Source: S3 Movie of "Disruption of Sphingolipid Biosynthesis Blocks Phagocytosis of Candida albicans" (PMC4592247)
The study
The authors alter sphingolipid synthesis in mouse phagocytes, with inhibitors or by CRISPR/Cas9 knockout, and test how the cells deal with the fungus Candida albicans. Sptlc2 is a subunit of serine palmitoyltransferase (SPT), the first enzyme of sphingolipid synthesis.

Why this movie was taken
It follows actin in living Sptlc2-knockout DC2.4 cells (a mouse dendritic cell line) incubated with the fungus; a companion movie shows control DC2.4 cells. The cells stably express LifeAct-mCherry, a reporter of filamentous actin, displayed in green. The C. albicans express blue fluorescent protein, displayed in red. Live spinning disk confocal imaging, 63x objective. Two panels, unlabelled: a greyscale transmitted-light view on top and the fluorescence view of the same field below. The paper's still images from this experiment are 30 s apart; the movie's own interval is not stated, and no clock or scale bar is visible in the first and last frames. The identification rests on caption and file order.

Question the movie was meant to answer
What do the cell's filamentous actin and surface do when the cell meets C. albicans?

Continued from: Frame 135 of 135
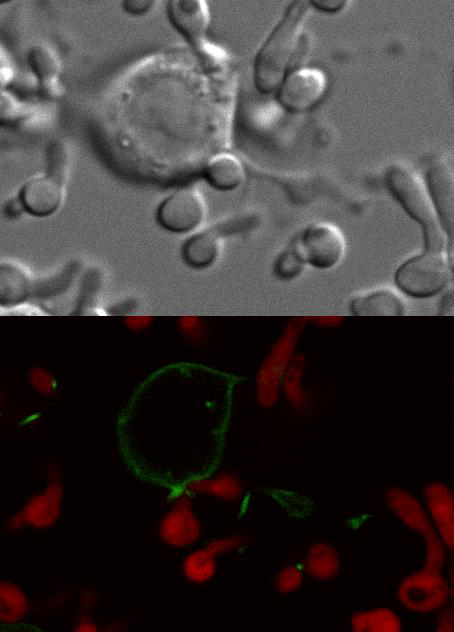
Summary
A phagocyte normally binds fungal wall sugars, pushes branched actin around the particle, closes the cup and then sheds its actin. Sphingolipids help organise the membrane where this occurs. This Sptlc2-knockout dendritic cell carries out the early, motile steps, and several partial cups, without any visible complete engulfment. It begins rounded, with a thin LifeAct cortex beside oval yeast (frame 1). One large yeast rolls along its flank (frames 11–20), meets a LifeAct wedge (frame 33) and becomes attached by a nub (frame 38), while ruffles rise and collapse on changing sides (frames 33–46). A lobe seems to cover that yeast (frame 49), but it is back at the margin by frame 51. A folded sheet loops around another yeast and collapses (frames 61–63). A process reaches a budding yeast (frame 88) and curls around most of its bud (frames 89–94), but slips to a tether that breaks (frame 101). Actin also nearly surrounds a fungal tip at the upper side (frames 97–101) without taking it in. Meanwhile many fungi form germ tubes. At frame 135 the cell is rounded again, with an actin focus where tubes meet its cortex. The movie's interval is unstated, so durations are unknown.

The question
The movie answers this partly. F-actin remains dynamic, and it does gather at fungi, yet no contact ends with a closed cup and a fungus inside in this plane. The best candidates, at frames 49, 61–62, 89–94 and 97–101, all fail, and much ruffling arises away from contacts. Adhesion seems to last: the large yeast appears to stay at the margin from about frame 37 to at least frame 73.

The control cell in the companion movie makes a useful contrast. It also ruffles in changing directions for about 80 frames. Then it meets a yeast: LifeAct gathers at the contact and surrounds it within about four frames, the yeast is drawn inside, and the actin ring is mostly shed two frames later. This knockout cell starts such responses but does not finish them. That fits work in a macrophage line, where Sptlc2-knockout cells still assembled actin at zymosan but about 40% of attempts failed, against about 10% in wild type (PMC7858061). In those failures actin stayed at the contact; here it mostly comes and goes. One cell of each kind cannot show that loss of SPT causes the difference. A single confocal plane could miss cups above or below, such as the tube overlapping the cell at frames 119–135.

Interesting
The cell leaves LifeAct-bearing pieces on strands and beside fungi (frames 33, 101, 135). They could be retraction fibres, adherent membrane fragments or out-of-plane extensions still attached to the cell. I am confident they recur, but unsure whether they are detached. A membrane dye with z-stacks would test continuity.

The failed cups stop at different stages: a loop that opens again (frames 61–63), a hook that slips from a bud (frames 89–96). In the macrophage study the receptor dectin-1 clustered normally without sphingolipid synthesis, but the inhibitory phosphatase CD45 was not cleared from the contact (PMC7858061). Weak signalling of that kind could leave cups unfinished here, but this is a guess, and turning or drifting yeast could also pull them apart. Imaging dectin-1, CD45 and a Rac biosensor with LifeAct on tethered particles would separate the two. Switching fronts alone are unlikely to be a knockout effect, since the control cell does this too.

Fungi germinate while uningested, and tubes meet the cortex at an actin focus (frame 135). Delayed uptake might let yeast become hyphae that are harder to engulf. Germination is clear, but the consequence is speculative. Uptake of yeast-locked and wild-type *Candida* could be compared in both cell types.

